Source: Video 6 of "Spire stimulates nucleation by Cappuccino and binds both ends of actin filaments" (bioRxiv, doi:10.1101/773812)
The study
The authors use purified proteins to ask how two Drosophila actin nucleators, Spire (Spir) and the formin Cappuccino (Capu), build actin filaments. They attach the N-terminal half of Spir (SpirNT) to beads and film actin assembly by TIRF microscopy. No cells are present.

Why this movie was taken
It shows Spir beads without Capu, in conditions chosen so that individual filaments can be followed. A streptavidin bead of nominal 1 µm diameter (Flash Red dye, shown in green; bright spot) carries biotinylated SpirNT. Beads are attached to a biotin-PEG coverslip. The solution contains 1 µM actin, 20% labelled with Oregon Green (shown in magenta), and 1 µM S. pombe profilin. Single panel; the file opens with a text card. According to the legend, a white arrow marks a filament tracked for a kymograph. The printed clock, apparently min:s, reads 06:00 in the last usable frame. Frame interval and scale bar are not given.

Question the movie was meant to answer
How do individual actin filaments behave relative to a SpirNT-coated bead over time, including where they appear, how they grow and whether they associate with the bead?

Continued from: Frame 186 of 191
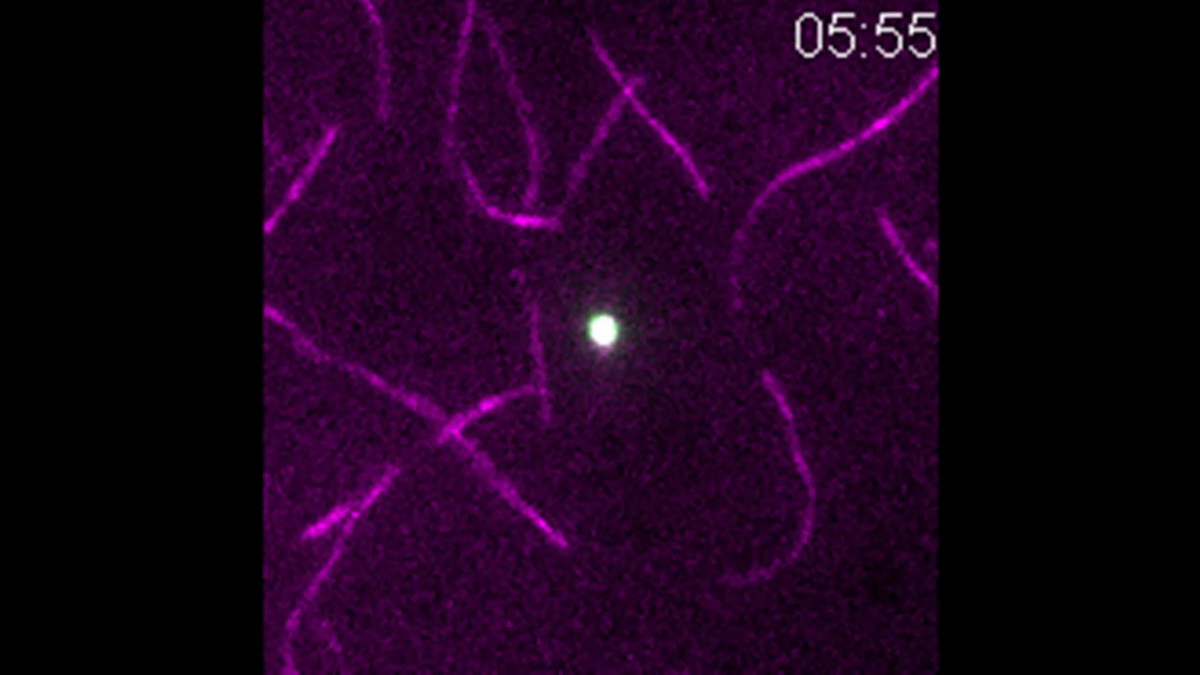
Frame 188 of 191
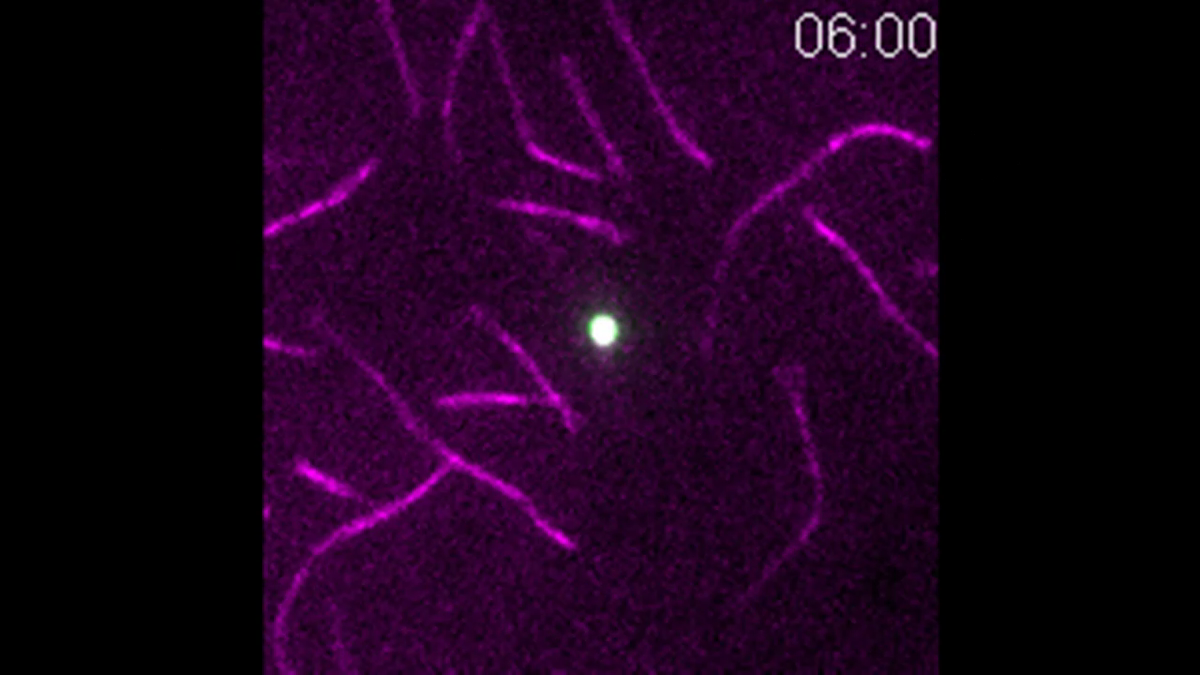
The SpirNT bead stays without a visible filament at the last usable time point. The probable released filament keeps diffusing: it tilts by about 35° and moves to roughly two bead diameters away at its nearest point, still about five diameters long, so it is not recaptured. Above the bead, the crossed pair separates completely, confirming a chance overlap. A sharply curved filament there is replaced by two pieces, from breakage at the bend or separation of two overlapping filaments. The short filament leaves the long one but still meets the released filament near the same place; over five seconds this could be brief sticking or coincidence.

Overall, the movie supports two reversible end-retentions, about three minutes and at least 90 seconds, with growth continuing at barbed-end-like rates. For the first filament, marks that stayed a fixed distance from the bead while the tip advanced place growth at the far end, so the held end is most likely the pointed one; the second filament's polarity is inferred from rate alone. Neither filament was clearly seen starting on the bead, so nucleation and capture remain unresolved.

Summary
SpirNT on a bead faces actin monomers and profilin, which restrains spontaneous nucleation but lets free barbed ends elongate. Actin filaments were already in solution at 00:05. One filament appeared beside the bead between 00:50 and 00:55, already about four bead diameters long, so it was preformed when it became visible. Its inner end stayed at the bead while the rest pivoted, bent and lengthened to about nine and a half diameters, roughly twelve subunits per second if the bead is truly 1 µm wide (bead glow makes this scale uncertain). A brighter patch about two diameters from the bead and a dim stretch at about three stayed in place while the tip advanced, so growth was at the far end and the held end was most likely the pointed one.

Between 04:10 and 04:25 the whole filament moved away, after about three minutes of retention. A second, shorter filament was then held, swung widely and lengthened from about two and a half to four and a half diameters. It probably detached at 05:40–05:45. Other filaments crossed nearby and left. Total visible filament length in the field rose several-fold between about 02:00 and 05:50, but at 06:00 no filament visibly touched the bead.

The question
The movie answers this partly. It shows association well: one end stays at the bead while the filament pivots and grows (00:55–04:05, frames 66–143), then the filament leaves (frames 146–150). A second episode supports this (frames 150–181), although crossings at 04:50 and 05:30 make its identity less certain.

Growth polarity is well supported for the first filament. The marks kept their distance from the bead most clearly from 03:00 to 04:05, which insertion at the bead would not allow. Its tip was also often brighter than its middle, as expected for newly added, less bleached subunits, though closeness to the coverslip could do the same. No independent end marker was used, and the second filament's polarity rests on rate. Where filaments originate is not answered for the held ones: neither was clearly seen starting on the bead, and a start above the TIRF layer would be hidden. Most other filaments first appeared away from it.

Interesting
1. The bead visibly held few filaments while filaments accumulated elsewhere, and close passers left. In companion movies of this study, SpirNT beads without profilin, or with CapuCT added, already carry dense radial actin by 01:15, so profilin without Capu probably limits nucleation here. Spir may also favour ends over filament sides, or few bead-bound molecules may be accessible. Confidence is moderate for the pattern and low for the cause. Vary SpirNT density, include uncoated beads, and add preformed filaments with marked ends.

2. The second filament became visible as the first was leaving. It might be a stub from breakage near the bead, a new nucleus or a captured filament. Confidence is low, because filaments move in and out of the TIRF layer. Two-colour actin pulses and faster imaging with deeper illumination would separate these; WH2 mutants would test nucleation.

3. Free filaments probably broke far from the bead at 02:55–03:00 and around 04:40. Light damage or bending could create new growing ends, adding filaments without Spir nucleation. Confidence is moderate to low, since overlapping filaments may have separated and the first lay partly beyond the field edge. Vary the light dose and oxygen scavenging, and compare SpirNT-free beads to test for soluble Spir.

